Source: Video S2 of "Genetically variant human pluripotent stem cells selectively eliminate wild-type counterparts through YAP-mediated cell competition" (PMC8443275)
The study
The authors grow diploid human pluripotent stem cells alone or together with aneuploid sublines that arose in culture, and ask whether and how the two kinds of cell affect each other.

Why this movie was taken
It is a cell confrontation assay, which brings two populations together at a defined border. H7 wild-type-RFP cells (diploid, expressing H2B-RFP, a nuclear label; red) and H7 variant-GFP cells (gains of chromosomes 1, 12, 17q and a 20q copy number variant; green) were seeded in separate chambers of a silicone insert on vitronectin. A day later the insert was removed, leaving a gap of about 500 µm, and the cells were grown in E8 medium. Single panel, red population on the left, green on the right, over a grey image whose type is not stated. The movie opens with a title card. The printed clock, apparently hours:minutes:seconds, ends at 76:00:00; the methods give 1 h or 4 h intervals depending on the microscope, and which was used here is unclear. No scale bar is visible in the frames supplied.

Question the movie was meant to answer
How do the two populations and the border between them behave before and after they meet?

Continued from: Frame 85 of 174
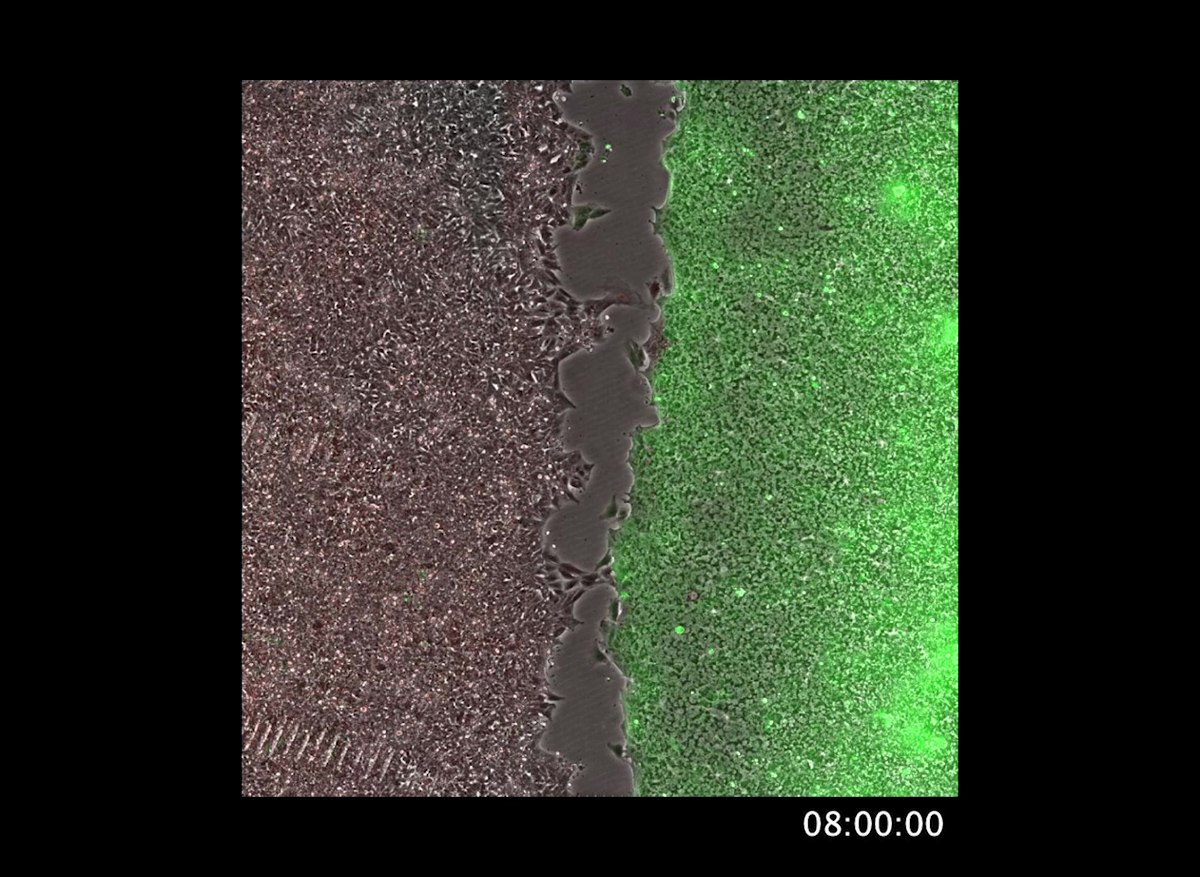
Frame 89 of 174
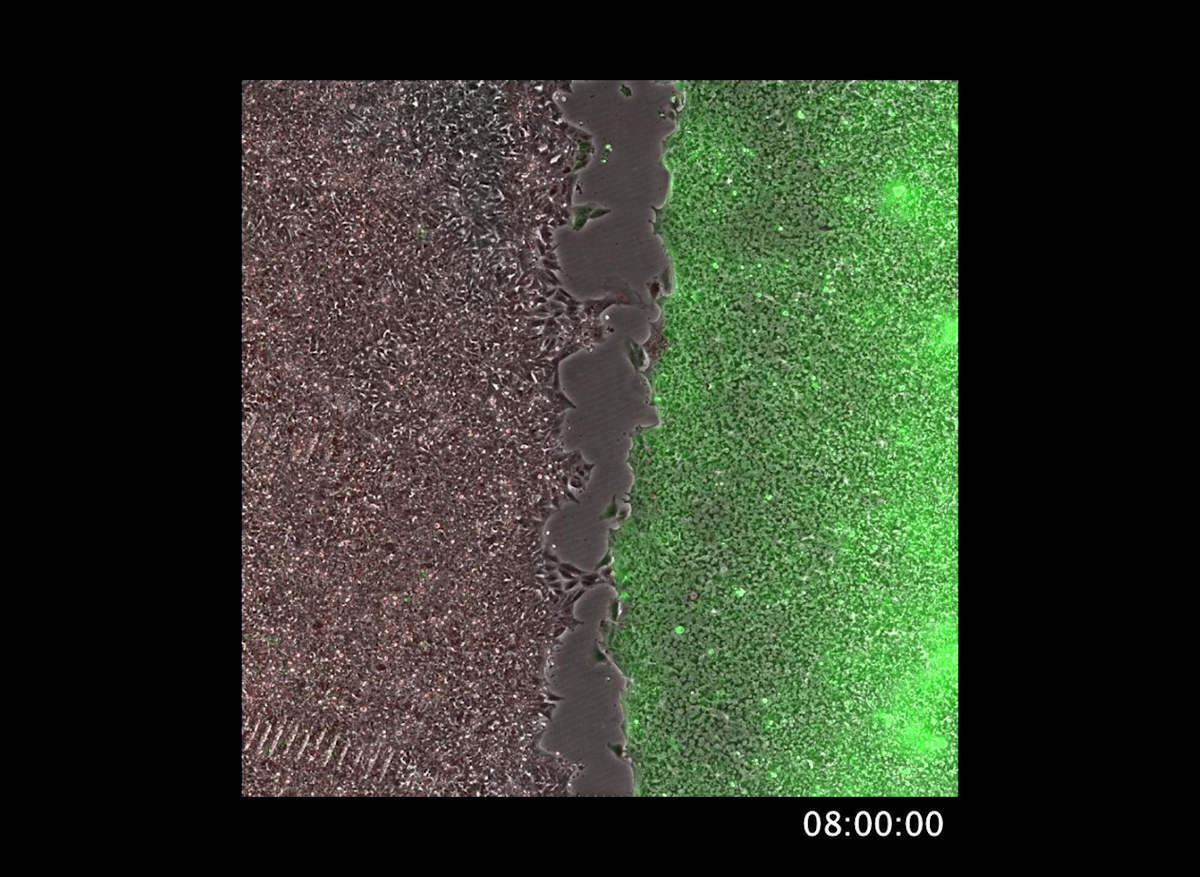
Neither sheet has changed: the clock still reads 08:00:00 and the fronts, the bridges and the fragmented GFP-positive body are where they were. This is a held time point, so it does not mean that spreading has paused.

The same view does show how the fronts differ. Several cells at the variant edge are larger, flatter and dimmer in GFP than the packed cells behind them, probably because they spread into free space and become thinner, although lower expression is possible. The wild-type edge instead has loose, elongated cells along smooth, concave stretches. Such arcs can form under actomyosin tension between anchored cells, but uneven seeding or detachment would look similar.

One wild-type region set back from the gap has almost no RFP tint, but it ends abruptly along a straight line that has kept its place since 0 h and cuts across the cell layer. That is an image-tile artefact, not reporter silencing or a different cell population, so missing RFP there says nothing about wild-type loss.

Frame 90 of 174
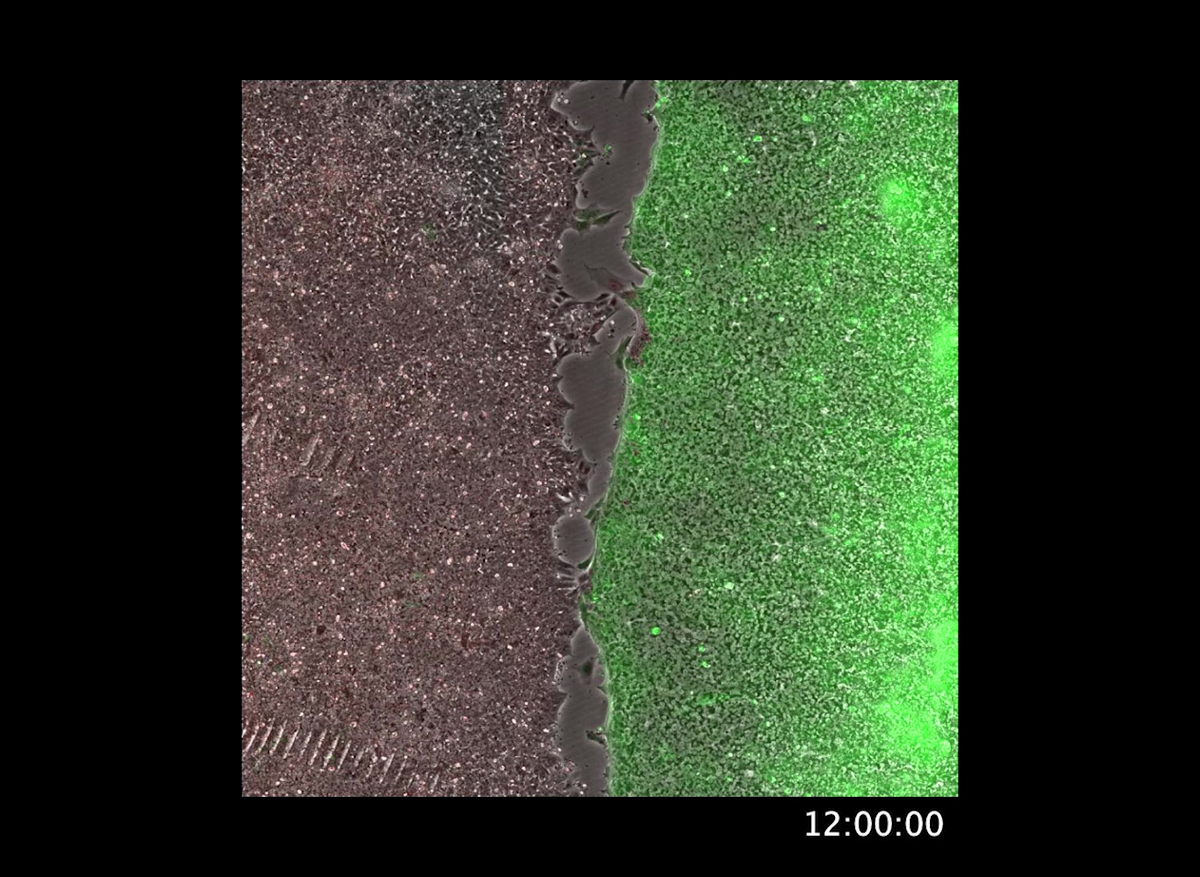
The variant sheet now covers its largest stretch in one interval so far, taking roughly a fifth to a third of the remaining gap along much of its length. A bright GFP-positive cell behind the front appears to shift forward about as far as the edge, although 4 h sampling makes that match tentative. If it is right, the sheet moves collectively rather than only its border cells crawling. The front has also smoothed from scalloped to nearly continuous, and most of its flat border cells are no longer distinct; shared tension, perhaps through an actomyosin cable, or crowding from behind could do this.

The wild-type layer becomes finer and more evenly packed, but its edge gains only patchily. At the lower bridge the variants now press against short, crowded wild-type cells, so contact is becoming front-to-front there and the gap is splitting into pockets. Near the upper bridge the variant edge is indented around the RFP-tinted cluster, perhaps slowed by tethered cells. No displacement of the wild-type front is visible yet.

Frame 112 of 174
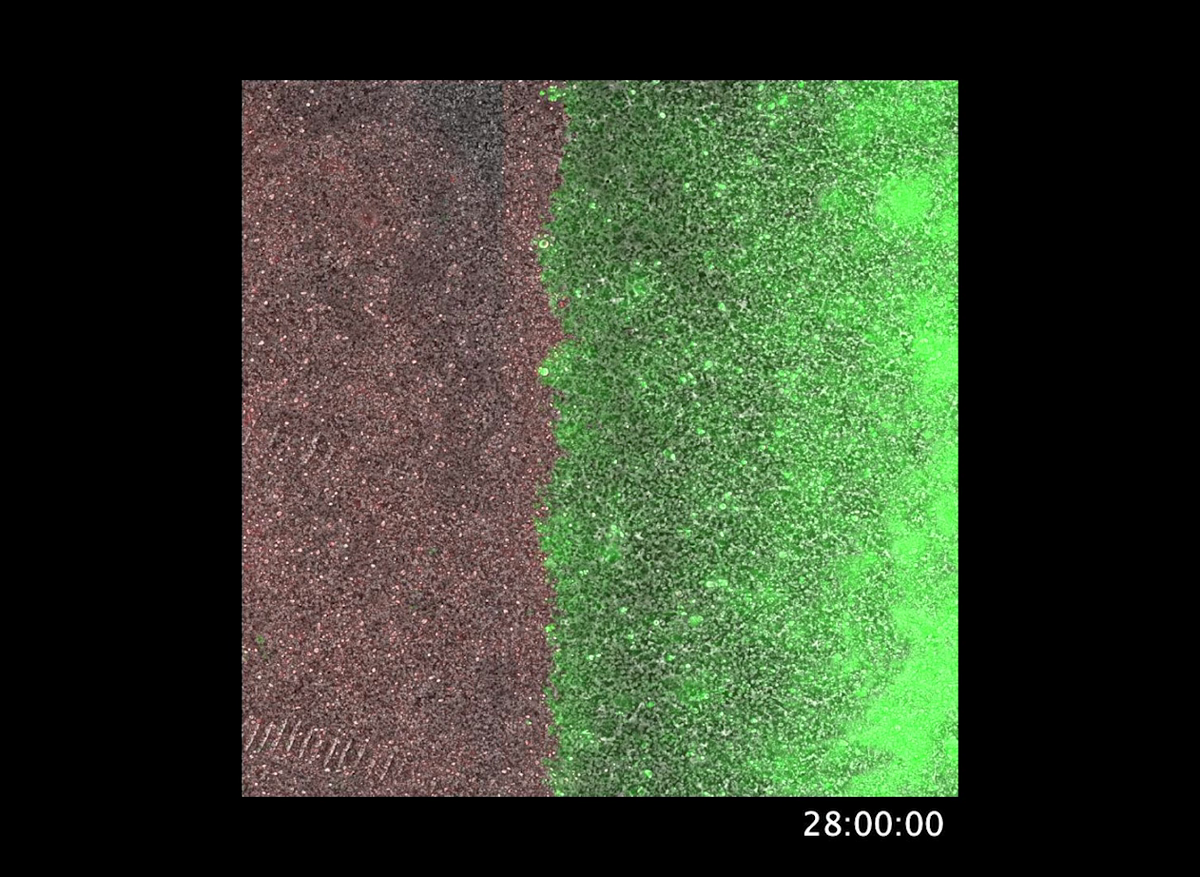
The variant sheet closes the gap and meets the wild-type layer along its whole length, zipping outward from earlier contact sites: much of the lower half is sealed by 16 h, only small openings remain near the upper end at 20 h, and none remain by 24 h. Variants cover most of the last open space.

After contact the border stays sharp, with little mixing, but it does not stall. By 24 h it already lies behind the original wild-type edge along most of its length, and from 24 to 28 h it shifts further toward the wild-type side, several times more slowly than the free variant front moved. In the companion confrontation of wild-type with wild-type cells, the border hardly moves over the same 4 h. The wild-type projection that reached the variants has shrunk to a shallow notch, so its cells were compacted, displaced or lost. Short variant tongues suggest uneven pushing.

Wild-type cells are smaller and more tightly packed, consistent with division and compression. Bright, rounded bodies, some RFP-positive, are scattered over the layer and at the border and could be dividing, dying or shed cells, but H2B-RFP does not resolve enough nuclei to judge death.

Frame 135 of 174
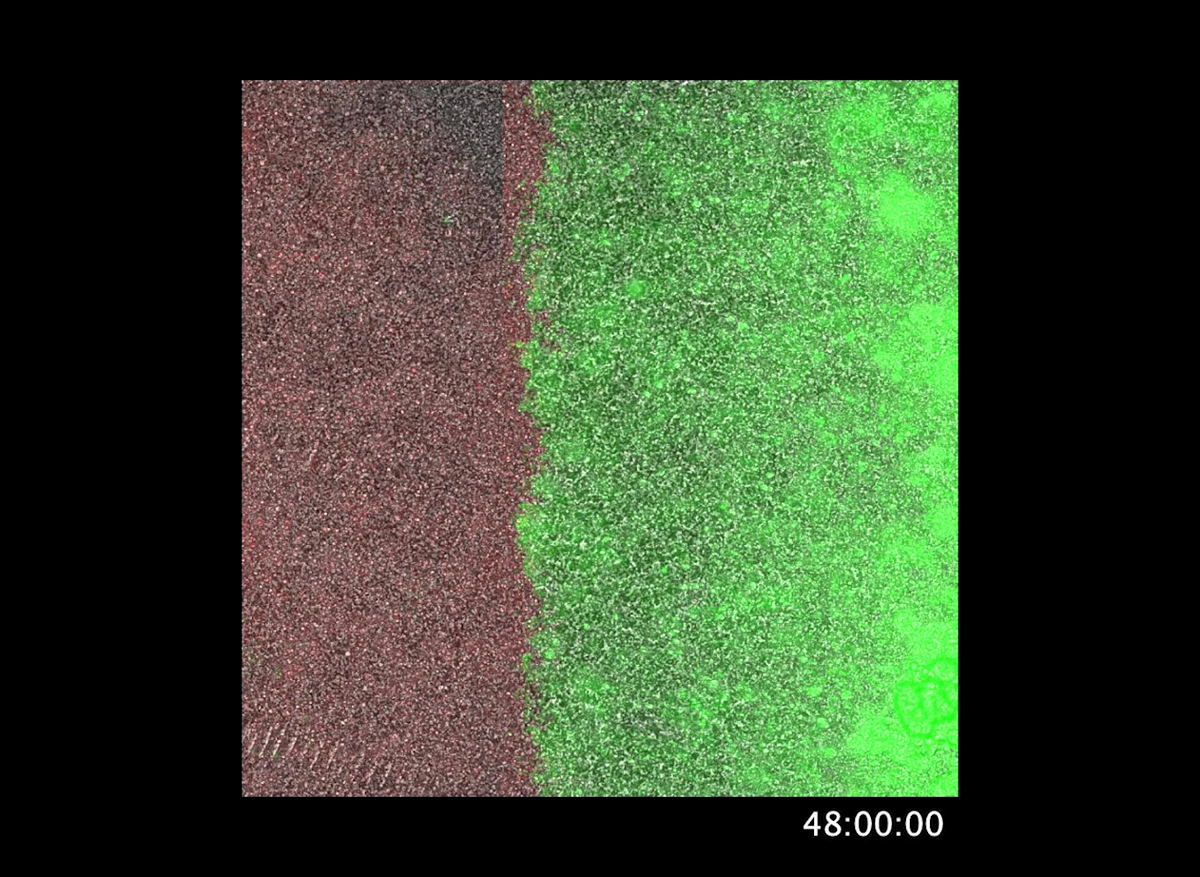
The variant sheet keeps pushing into wild-type territory, slowly and without a jump: over 20 h nearly the whole border shifts by about a fifth of the starting gap, probably four or five cell widths. Against the fixed, straight image-tile edge in the wild-type layer, the distance to the border visibly shrinks, so this is more than local flicker. In the companion wild-type against wild-type confrontation the border moves only a fraction as far over these hours, so two expanding sheets meeting do not produce such a shift by themselves. The border stays sharp but ragged, with short interlocking fingers, as expected if neighbours exchange locally without wholesale mixing.

Both layers become more finely packed. GFP rises most in the formerly thin region that closed the gap, perhaps as division restores density, but H2B-RFP rises too, so reporter build-up may contribute. From 36 h, curved, GFP-bright folds or domes appear at the far margin of the variant sheet, probably crowded cells lifting or buckling out of plane. However, a GFP-bright cluster behind the border barely moves, so if it is part of the layer, the shift is not simple whole-sheet translation.

In other epithelia, crowding can kill sensitive cells (PMC4848481) or drive extrusion, but wild-type loss is not resolved here, so displacement and elimination both remain possible.

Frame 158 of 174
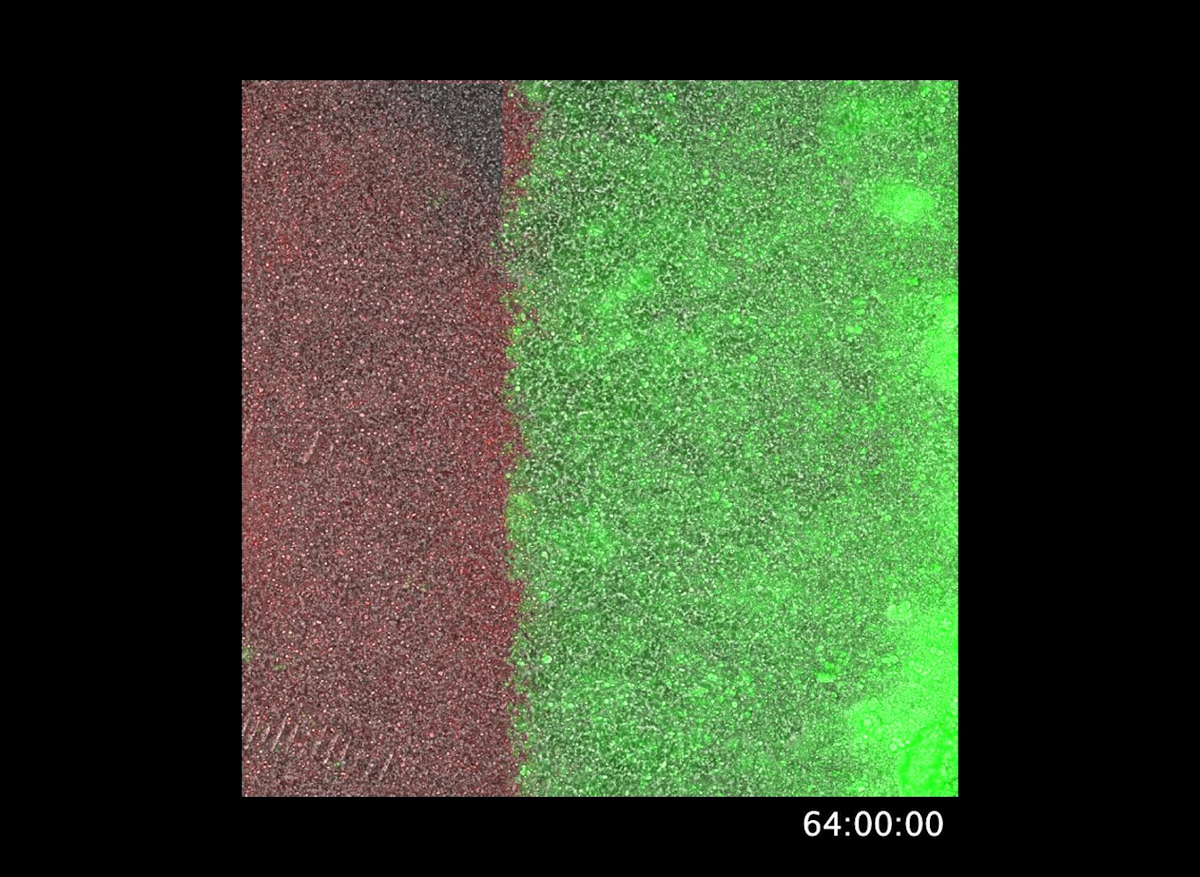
The variant sheet goes on displacing the wild-type front in small, uneven steps. By 64 h the border has shifted by probably three or four more cell widths, at an almost unchanged pace, and below the RFP-poor patch it has reached the fixed image-tile edge. That edge is only a landmark: the wild-type layer continues beyond it, so the cells there have been pushed back or replaced locally, not used up. Some wild-type clusters farther along still protrude into the variants, so resistance or pressure varies locally. GFP flecks deep in the wild-type layer do not grow into colonies, which argues for advance at the border rather than seeding ahead of it.

H2B-RFP near the border now exceeds that deeper in the wild-type layer, reversing the earlier pattern, which would fit nuclei being compacted there, although deaths remain unresolved. Behind the front, GFP-bright clusters hardly advance. If they belong to the layer, division, spreading or rearrangement near the border contributes more than whole-sheet sliding.

GFP falls in much of the far variant region without visible thinning of the sheet, so there it does not simply report density; lower expression, layering or focus could explain it.

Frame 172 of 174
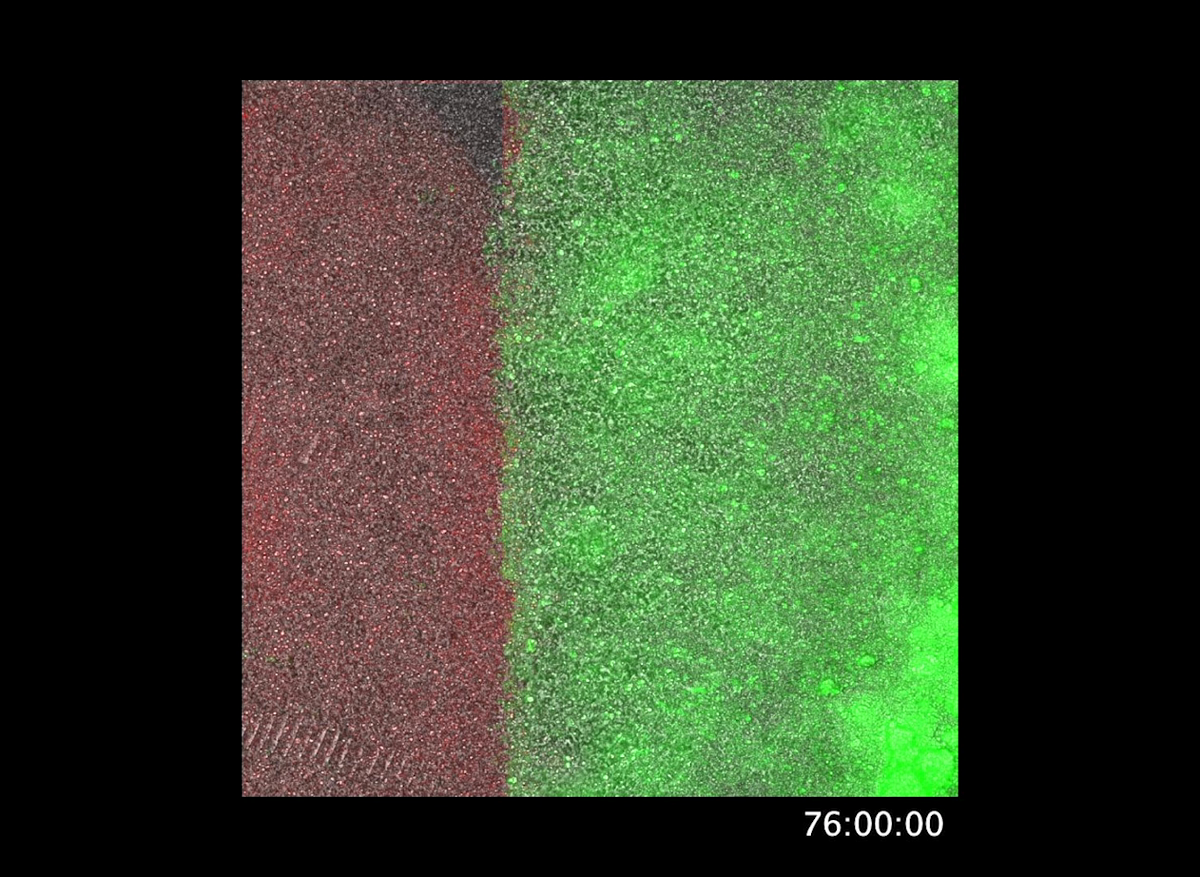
The variant sheet keeps gaining ground to the end, by probably two or three cell widths over these 12 h, along the whole border rather than only where wild-type clusters protruded, and without slowing. Below the RFP-poor patch the variants now lie past the image-tile edge. The border is only modestly straighter than at 64 h, and its alignment with that tile edge may exaggerate this.

H2B-RFP strengthens in a band just behind the wild-type front while it stays level deeper in the layer, supporting compaction of nuclei there. Scattered RFP specks, some beside GFP, lie in the variant margin, where GFP has also dimmed. They could be trapped wild-type cells, dying remnants or overlap of the two layers, but deaths still cannot be resolved.

GFP-bright clusters deeper in the variant sheet move little, again favouring growth and rearrangement near the border over whole-sheet sliding. Overall, the variants closed most of the gap, then displaced the wild-type cells at a slow, steady pace with little mixing; whether by mechanical compression, elimination or both, this movie alone cannot say.

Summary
Pluripotent stem cell sheets spread into free space by border crawling and by division behind the edge; once packed, they compete for room. At 0 h the variants form a dense sheet and the wild-type layer is looser, above all at its edge. By 8 h the variant front has advanced compactly, while wild-type cells mostly fill spaces within their own layer. A few elongated cells, probably wild-type, bridge the gap first. The fronts then zip together from these contacts between about 12 and 24 h, with variants covering most of the space.

From 24 to 76 h the border stays fairly sharp but moves steadily into wild-type territory. After 28 h it shifts by about half the starting gap, or roughly ten cell widths, at about a quarter of the variants' early speed in free space and without slowing. A gap of 500 µm would make this about 250 µm, but the gap may have narrowed before imaging began, so distances in micrometres are uncertain. Both layers pack more finely, and H2B-RFP strengthens behind the wild-type front, consistent with compaction. From 36 h, curved folds or domes at the far variant margin suggest strong crowding there too. Individual divisions and deaths are not resolved within the sheets.

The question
The movie clearly answers how the border behaves, but not why. Before contact, variants spread and the wild-type edge barely advances (frames 75 to 90, 0 to 12 h). After contact, variants displace the wild-type front with little mixing (frames 112, 135, 158 and 172, 28 to 76 h). The companion wild-type against wild-type confrontation (Supplementary Video 3) is the key comparison: both fronts advance about equally, and after they meet the border stays almost where it formed. Steady displacement is therefore not what two meeting sheets do by default, and fits a property of the variants. Unequal starting densities and one field per condition still limit this, and faster growth, pushing, compression-induced death and active elimination remain open. In this type of assay, apoptosis of the losing cells only at the border would point to contact-mediated competition, and apoptosis many cell diameters away to mechanical competition (PMC9325404); no death marker is shown here.

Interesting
First, the wild-type front hardly advances even into free space, so the asymmetry precedes broad contact. Wild-type fronts do advance in the companion control, which makes the sparse edge in this dish a likelier cause than poor wild-type motility. The observation is firm; the cause is uncertain. Gap assays at matched density, with and without blocking division, would separate these.

Second, H2B-RFP strengthens in a band behind the retreating wild-type front, passing the deeper layer at about 60 h. Compressed nuclei are likely, but expression, layering or imaging could contribute; confidence is moderate. In other epithelia, compaction alone can kill sensitive cells (PMC4848481). Nuclear segmentation, with YAP localisation and cleaved caspase-3 staining mapped against distance from the border, would test whether crowding changes signalling or causes death there.

Third, the sheets stay largely unmixed during 50 h of contact. The transition between the reporters broadens somewhat here and more in the wild-type control, as if variants and wild-type cells exchange neighbours less freely, but the two movies use different reporters, so this is only suggestive. Differences in adhesion or border tension, or simply the moving front, could keep them apart. Swapped nuclear labels would test the comparison, and E-cadherin and phospho-myosin staining with laser ablation would test tension.

